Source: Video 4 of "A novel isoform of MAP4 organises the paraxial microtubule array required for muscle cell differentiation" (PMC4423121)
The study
The authors use C2C12 mouse myoblasts in culture to ask how microtubules are arranged, grow and move before and during muscle differentiation, and test what microtubule motors and microtubule-associated proteins do in this.

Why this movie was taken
It is one of a set comparing the motility of marked microtubule segments between conditions. It shows an undifferentiated C2C12 myoblast treated with shRNA against dynein heavy chain. The cell expresses photoactivatable GFP-tubulin (paGFP-Tubulin, greyscale), which becomes fluorescent only where it is activated with 406 nm light. Bar-shaped regions were placed perpendicular to the microtubules, using mCherry-Tubulin as a guide (not shown here), so short microtubule segments light up. Single panel, live widefield imaging at 37°C, deconvolved. 90 frames; the printed clock runs from -7.61 s to 360.85 s, with negative times apparently before photoactivation. Average interval about 4 s (calculated from the clock). Scale bar 10 µm.

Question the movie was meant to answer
After photoactivation, do the marked microtubule segments stay in place, move or disappear in a cell treated with shRNA against dynein heavy chain, and if they move, how often and how fast?

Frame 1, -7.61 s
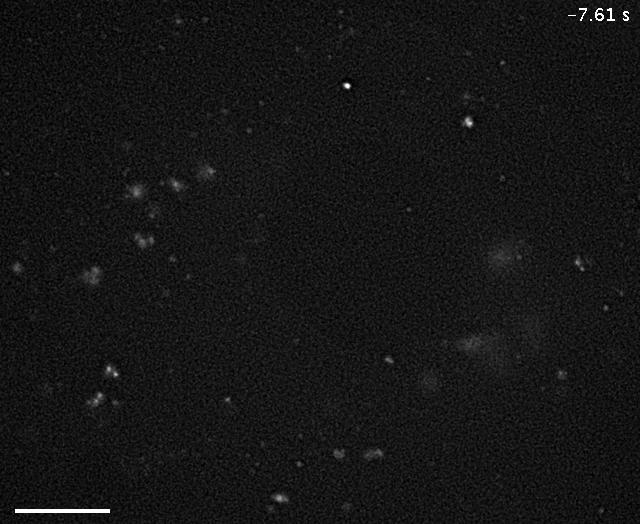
This undifferentiated C2C12 myoblast holds a network of microtubules, polymers of αβ-tubulin that gain and lose subunits mainly at their plus ends. In proliferating myoblasts most are known to grow out from the centrosome; differentiation shifts nucleation towards the nuclear envelope. Subunits inside the lattice stay put, so a marked segment moves only if the whole polymer is carried, and fades if the polymer depolymerises through it. Cytoplasmic dynein, a minus-end-directed motor, normally hauls cargo, but when anchored at the cortex or on another filament it can slide or hold microtubules; kinesins can also slide them. The shRNA against dynein heavy chain should deplete the motor subunit, so the test is whether segments still move without its full contribution. Knockdown cannot be judged from this frame.

Just before activation, the paGFP-tubulin is still dark: no filaments, bars or cell outline stand out, although the microtubules are presumably there. The scattered puncta and small clusters, some about 1–2 µm across, are therefore unlikely to be marked microtubules. They are probably autofluorescent lysosomes or other vesicles, with the hazier patches possibly out of focus, and they must not be counted later as moving segments.

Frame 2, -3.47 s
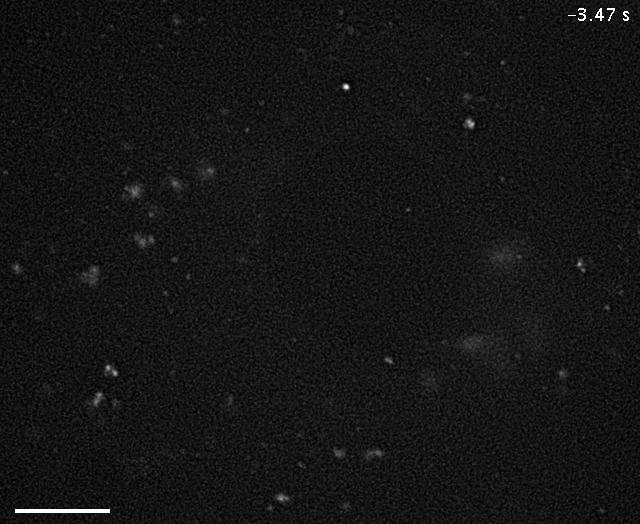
The paGFP-tubulin is still dark about 3.5 s before activation, so the microtubules remain unmarked and this interval says nothing yet about whether they move.

The vesicle-like puncta keep their overall arrangement, but several shift by roughly 0.1–0.3 µm in different directions. Uniform drift of the cell or stage would carry them all the same way, so this looks more like small, independent jostling, as expected of organelles held loosely in the cytoplasm. One small punctum in the lower part of the field becomes fainter and more smeared, probably because it moved or left focus. None makes a clear long run, but two frames cannot separate confined diffusion from brief motor-driven steps, nor show whether dynein is depleted. This restlessness fits the earlier reading of vesicles, and it sets a practical baseline: a marked segment must travel further, and persistently along its own axis, to count as transported.

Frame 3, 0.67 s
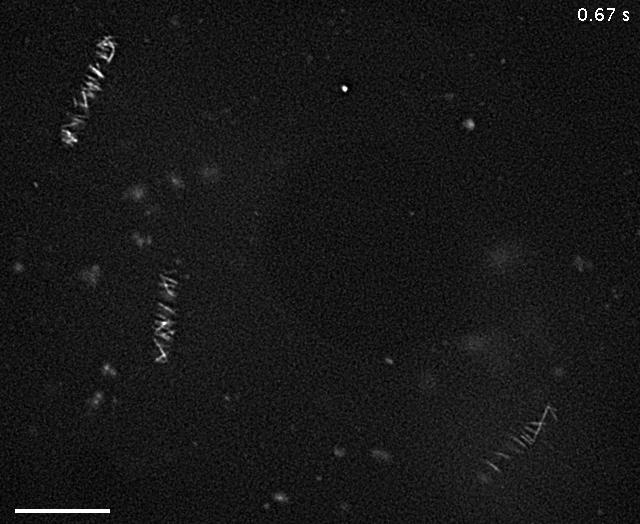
Photoactivation has marked short stretches of microtubule in three bars, each about 10–13 µm long and roughly 2 µm wide. The paGFP-tubulin now shows as separate thin filaments, because subunits locked in the lattice hold their place while activated free dimers probably diffuse away within a second or so, leaving little haze.

Most segments cross their bar, as intended, but many lie obliquely and form V or X shapes, so neighbouring microtubules are not strictly parallel here. In the lower-right bar the segments are sparser, and one runs almost along the bar, so it is marked over about 4 µm. That length reflects its orientation, not movement. A curved segment at the end of the upper-left bar suggests a bent microtubule.

The older puncta did not become filaments, which supports the vesicle reading. This frame sets the starting positions; it cannot yet show transport, loss of segments or any effect of dynein depletion.

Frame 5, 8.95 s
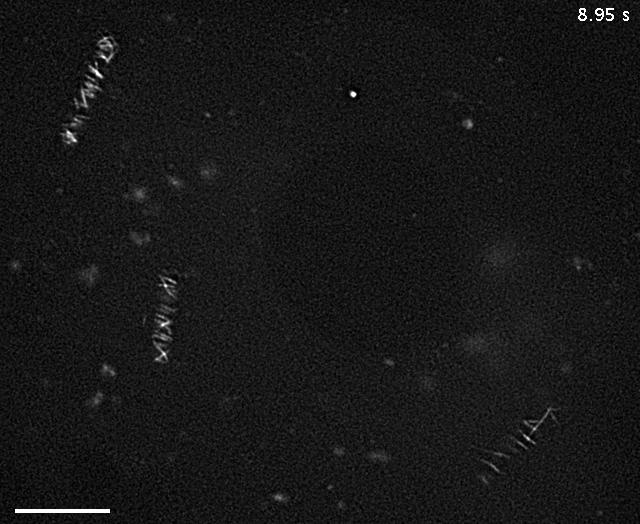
Most marked microtubules remain anchored over these 8 s, while a few seem to be sliding or bending. The three bars keep their positions and nearly all their signal, so there is no sign of widespread depolymerisation, and the whole array is not being hauled along.

The clearest change is in the sparse lower-right bar, where the long oblique segment tilts and its neighbours take up new crossings. Sideways motion like this suggests that forces are bending or pivoting these microtubules. Nearby, a faint extension reaches about 2 µm out of the bar. A second faint filament lies about 1 µm outside the middle bar. Both are candidates for segments sliding along their own axes, pushed by kinesin or by dynein that survived knockdown, but each is convincing only in this last frame. Recycled marked subunits would more likely spread thinly across the network.

The brightest punctum travels about 1 µm in a fairly consistent direction, so not all the vesicle-like bodies merely jostle.

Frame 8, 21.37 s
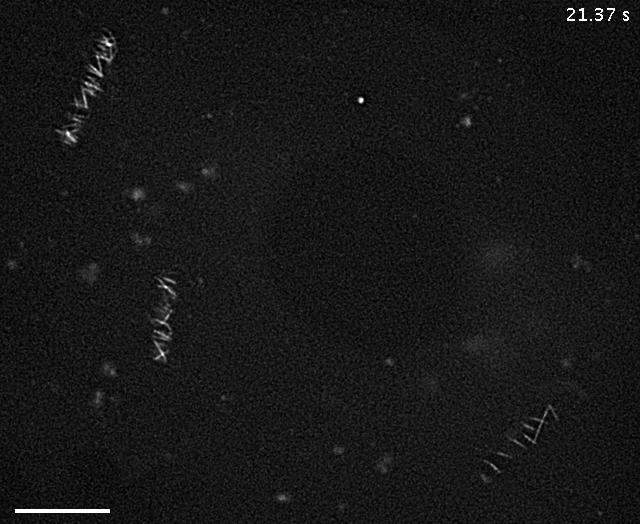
Most marked microtubules still hold their place. All three bars keep their positions and most of their signal 21 s after activation, so the lattice is turning over slowly and any transport involves only a minority. Within the bars, the microtubules keep bending and pivoting: the long oblique segment in the sparse lower-right bar swings steeper, and the looped segment at the end of the upper-left bar opens out. Motors, cytoplasmic flow or thermal bending could each cause this.

The two earlier sliding candidates weaken. The filament outside the middle bar fades at once without a path. The faint extension from the lower-right bar flickers in the same place without advancing, so it is more likely a dim continuation of its microtubule than a segment on the move. Two new candidates appear: a segment protruding about 1 µm from the lower end of the upper-left bar, and a very faint streak 2–3 µm beyond the lower-right bar. Both need to persist to count as transport.

The brightest punctum moves another 1 µm, slowing as it goes. Whether dynein or another force moves it is unclear.

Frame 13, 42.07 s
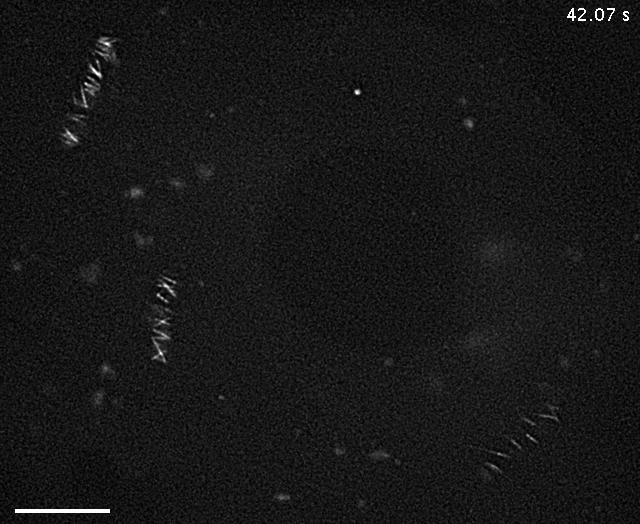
Most marked microtubules stay put over these 21 s, but individual ones can disappear abruptly. In the sparse lower-right bar, the long oblique segment loses roughly 1 µm from its lower end between 21 and 30 s, and the rest is gone by about 34 s, while its shorter neighbours remain. A shrinking end fits the first stage. Losing the last 3 µm within one interval would need at least 0.7 µm/s, whereas shortening in another mammalian cell line averages about 0.2 µm/s [PMC5962052]. Sliding away or leaving focus is therefore also possible, but no matching displaced segment appears nearby.

The two denser bars keep their place and most of their signal while their filaments continue to bend and cross differently. The protrusion from the upper-left bar does not persist, and neither does the faint streak beyond the lower-right bar, which weakens the case for sustained transport of either. The thin line reaching about 2 µm sideways from the lower-right bar is the extension seen earlier, still attached to the same segment and not advancing, so it does not support sliding.

The brightest vesicle-like punctum reverses and creeps back about 1 µm, averaging about 0.05 µm/s. Reversals occur when opposing motors share a cargo, but flow or a tether could also do this. None of this yet isolates dynein's role.

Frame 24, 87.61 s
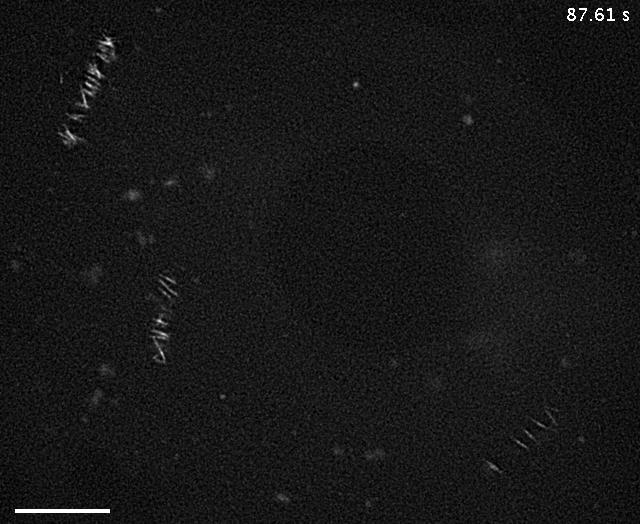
Microtubules are now being lost one at a time while most of the marked array stays anchored. In the sparse lower-right bar, the segment second from the lower end loses its faint sideways extension between about 59 and 63 s and vanishes itself by about 67 s, leaving a gap. That order fits an end shrinking through the marked stretch. The middle bar thins just below its upper group, where crossed filaments give way to nearly parallel ones. Local losses among persistent neighbours fit catastrophe and shrinkage of individual dynamic microtubules better than bleaching, which should dim them all, although sliding or leaving focus cannot be excluded.

The best transport candidate so far is a short, faint segment about 2.5 µm outside the upper-left bar. It appears between about 50 and 54 s, then stays put. If it came from the bar, it travelled at 0.6 µm/s or more, within the range of motor-driven sliding, but its path is not seen and it lies nearly parallel to the bar, so a filament or vesicle entering focus remains possible.

The brightest punctum slows to about 0.02 µm/s.

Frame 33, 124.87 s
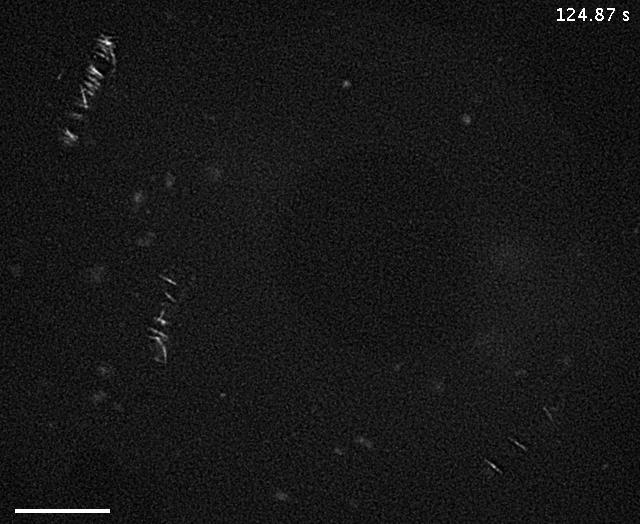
One microtubule segment now gives the clearest case of transport so far, and it moves in jumps. In the sparse lower-right bar, a segment near the upper end swings over by about 92 s. At 96 s its place is empty and a short filament of similar length and brightness lies about 3.7 µm away, on the side facing the dark, probably nuclear, area. It pauses there for about 8 s while curling into a U, then jumps a further 2.5 µm by 108 s and halts. The two jumps need at least 0.9 and 0.6 µm/s, roughly along the filament's own axis. Such speeds suit motor-driven sliding, by kinesin or by dynein left after knockdown, and the U shape suggests pushing against an obstacle or a held end. Filament polarity is unknown, so the direction does not identify the motor. From about 117 s only a blurred patch remains near its last position, probably out of focus.

Most other segments stay put or vanish individually, including one beside the traveller by 92 s. The middle bar's upper group drops from about four filaments to two by about 100–104 s, probably by depolymerisation. Its lower loop reshapes into an arc, and a curved filament bows from the upper-left bar, suggesting bending forces on held microtubules. The short segment beside that bar pivots back and forth without leaving.

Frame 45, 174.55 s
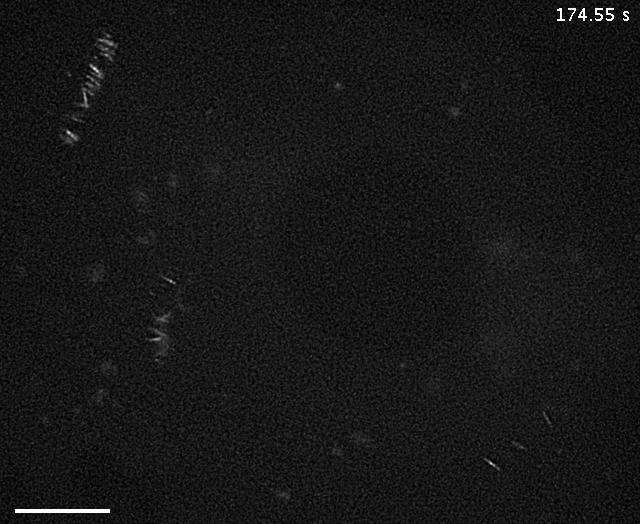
Most surviving microtubules remain held in place between about 125 and 175 s. One weak exception lies on the nuclear side of the upper-left bar, where a faint short patch emerges about 3 µm from the bar near 158 s and shifts about 1.3 µm further from it by 166 s, roughly 0.15 µm/s, before dimming. It may be a displaced segment, but it is barely above background and its start is unseen. Single losses continue: the lower of the middle bar's two upper filaments is gone by 133 s, while its neighbour stays put, again favouring depolymerisation of one polymer over a general loss. The filament bowing from the upper-left bar also disappears early, by catastrophe, straightening or leaving focus. The middle bar's lower loop breaks up late, leaving a diffuse patch, perhaps because the bent microtubule moved out of focus. In the lower-right bar three segments persist, the middle one pivoting and dimming without leaving. Puncta dim too, so bleaching or focus probably accounts for part of the fading.

Two vesicle-like puncta near the probable nucleus, about 13 µm apart, each move about 1.5 µm in the same direction between 141 and 150 s; one then partly returns. The bars do not follow, ruling out stage drift. The shared direction suggests local cytoplasmic movement more than separate motor runs, and it cannot reveal how much dynein remains.

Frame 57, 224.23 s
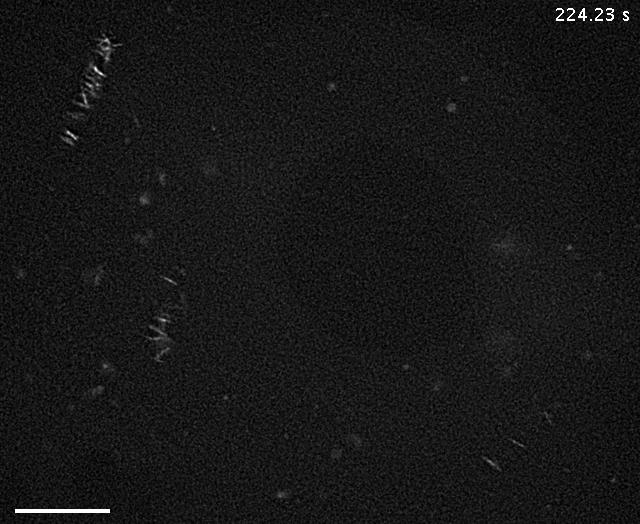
Most of the remaining marked microtubules stay anchored, and none makes a clear run in this interval. All three segments of the sparse lower-right bar survive near their earlier positions, nearly four minutes after activation, so this minority of the lattice is long-lived.

Between about 208 and 212 s many vesicle-like puncta sharpen together across the cell, which points to a small focus shift rather than a cell-wide response. Filaments in the upper-left bar become crisper, and the middle bar's diffuse lower patch resolves into a curved filament again. That supports the earlier guess that the bent microtubule had left focus instead of depolymerising, and it means some of the other fading may also have been focus. The uppermost lower-right segment blurs at the same time, so its weakening need not be shrinkage.

The faint patch on the nuclear side of the upper-left bar has halted about 5 µm from it by 179 s, and in the sharper focus it resolves into a short filament at 212 s. The slow shift seen earlier may therefore have carried a microtubule segment, but no frame shows it leaving the bar.

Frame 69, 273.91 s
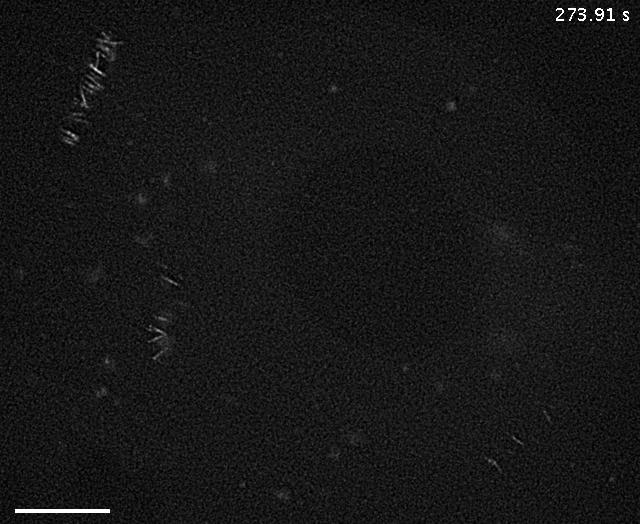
Most marked microtubules are still held in place about 4.5 minutes after activation, and no segment makes a traceable run. The upper-left bar keeps its ladder of filaments, and all three segments of the sparse lower-right bar remain within a fraction of a micrometre of their earlier positions. In the middle bar, the isolated upper filament stays put while the lower group keeps changing its angles, consistent with local bending or pivoting of polymers that remain held.

A short, bright fragment, about 1 µm long, appears at 245 s in the gap below the middle bar's isolated filament, turns through tens of degrees by 253 s and is gone at 257 s. Its sudden arrival and loss suit a marked fragment carried through or tumbling across the focal plane, but its path is unseen. On the outer side of the upper-left bar, a thin curved filament links a faint streak back to the bar at about 237–241 and again near 261–266 s, so that streak is probably part of a bent microtubule still attached there.

The faint filament on the nuclear side of the upper-left bar does not travel. It contracts to a compact streak at 249–257 s and has faded strongly by about 266 s. Shrinkage in place, tilting or departure from focus could explain this.

Stable anchoring therefore dominates here, but this cell alone cannot show that dynein depletion causes it.

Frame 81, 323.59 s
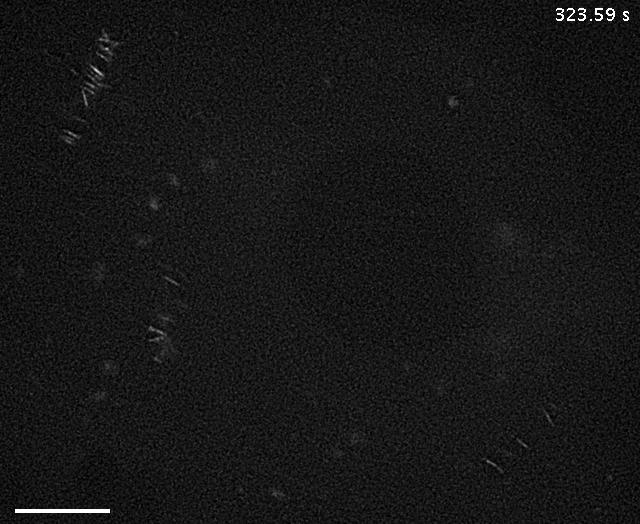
Local microtubule loss continues in an otherwise anchored array. In the upper-left bar, the segments just above its lowest group are still present at about 307 s and largely gone by about 315 s, opening a gap between persistent neighbours. No displaced set appears nearby, so shrinkage of a few dynamic polymers fits better than transport, although a local tilt out of focus could contribute. The faint short streak just over 1 µm outside this bar keeps the place it has held for more than two minutes, so it is no new arrival.

The lowest segment of the sparse lower-right bar arches into a hook at about 278–290 s and lies nearly straight again by about 307 s without leaving its place. This suggests an elastic polymer bent and released while still held; motors, flow or contact with other structures could supply the force. In the middle bar the upper filament barely moves while the lower group partly blurs.

Two vesicle-like puncta between the left-hand bars creep about 1 µm towards the probable nucleus, mostly after 290 s. Slow organelle movement therefore continues without carrying the marked microtubules.

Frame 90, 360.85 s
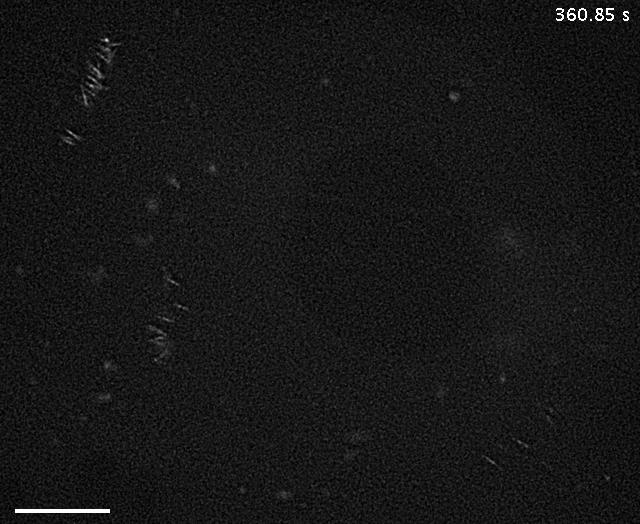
The marked microtubules stay anchored to the end: about six minutes after activation, parts of all three bars remain at their original sites, and no segment makes a traceable run here. Between about 348 and 357 s several vesicle-like puncta sharpen while the uppermost lower-right segment blurs, so another small focus shift probably occurred. A filament then becomes clear on the nuclear side of the middle bar, where a faint haze already lay, so it more likely entered focus than slid there. The middle lower-right segment briefly bends and recovers in place.

The gap in the upper-left bar persists through this shift while the groups on either side stay sharp, which strengthens the case for local depolymerisation.

Overall, this cell shows long-lived, flexible microtubules, piecemeal losses and one good transport candidate, which jumped at 0.6–0.9 µm/s or more between pauses. That is far less movement than in an undifferentiated myoblast without this knockdown from the same set, where most bars break into scattered, curving segments within about two minutes. The contrast fits a role for dynein in moving microtubules, but rests on one cell each, without a measure of knockdown.

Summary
Microtubules grow and shrink mainly at their plus ends, so paGFP-tubulin locked in the lattice reports whether a polymer is carried, held or lost. Before activation (-7.61 and -3.47 s) only vesicle-like puncta show. By 0.67 s three bars of short segments are marked in this dynein-shRNA myoblast.

Most segments then stay where they were made, pivoting and bending in place. Individual segments are lost among persistent neighbours: the long oblique one in the sparse lower-right bar by 34 s, others there by 67 and 92 s, some of the middle bar's upper group by 100–133 s, and a group in the upper-left bar by about 315 s. Depolymerisation probably explains many losses, but focus shifts (near 208–212 and 348–357 s) and bleaching contribute to fading. One segment probably slides, in jumps, between 92 and 108 s. Parts of all three bars remain at 360.85 s, so some polymers are held and stable for six minutes.

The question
Most marked segments stay in place, some disappear singly, and very few move away. The best transport event is in the lower-right bar: a segment leaves between 92 and 96 s, appears about 3.7 µm away, pauses about 8 s while curling into a U, then jumps another 2.5 µm by 108 s. The jumps need at least 0.9 and 0.6 µm/s; averaged over the pause, the net speed is only about 0.3 µm/s. A weaker candidate beside the upper-left bar shifts at roughly 0.15 µm/s at 158–166 s. Candidates at about 9, 21, 54 and 245 s lack a traceable path, and the sideways line from the lower-right bar never advances. Comparing 8.95, 87.61, 224.23 and 360.85 s shows the anchoring and losses.

In an undifferentiated myoblast without this knockdown from the same set, segments leave most bars within seconds and the longest bar is scattered by about two minutes, so movement here is clearly rarer. The movie answers partly: transport is rare in this cell, but one good event sampled every 4 s gives no rate. Dynein's role needs more cells, a matched control shRNA and measured knockdown.

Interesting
1. Microtubule lifetimes look uneven. The sparse bar falls from about nine segments at 8.95 s to three by about 96 s, and those three last to the end. This may mean a dynamic and a stabilised population; moderate confidence, given few segments and focus changes. Test by staining the same cell afterwards for detyrosinated or acetylated tubulin.

2. Microtubules bend while held. One hooks at 278–290 s and is nearly straight by about 307 s. Local forces may act on polymers anchored or crosslinked on either side. I am confident of the bending, unsure of its cause. Test with faster 3D imaging, kinesin-1 depletion and myosin inhibition.

3. Vesicle-like puncta keep moving: the brightest reverses after about 21 s, two shift about 1.5 µm in the same direction at 141–150 s, and two creep towards the probable nucleus after 290 s. Kinesins, residual dynein or cytoplasmic flow could drive this; the shared shift favours flow. The movement is clear; their identity and motor are guesses. Test with LysoTracker, matched control cells and a dynein immunoblot.

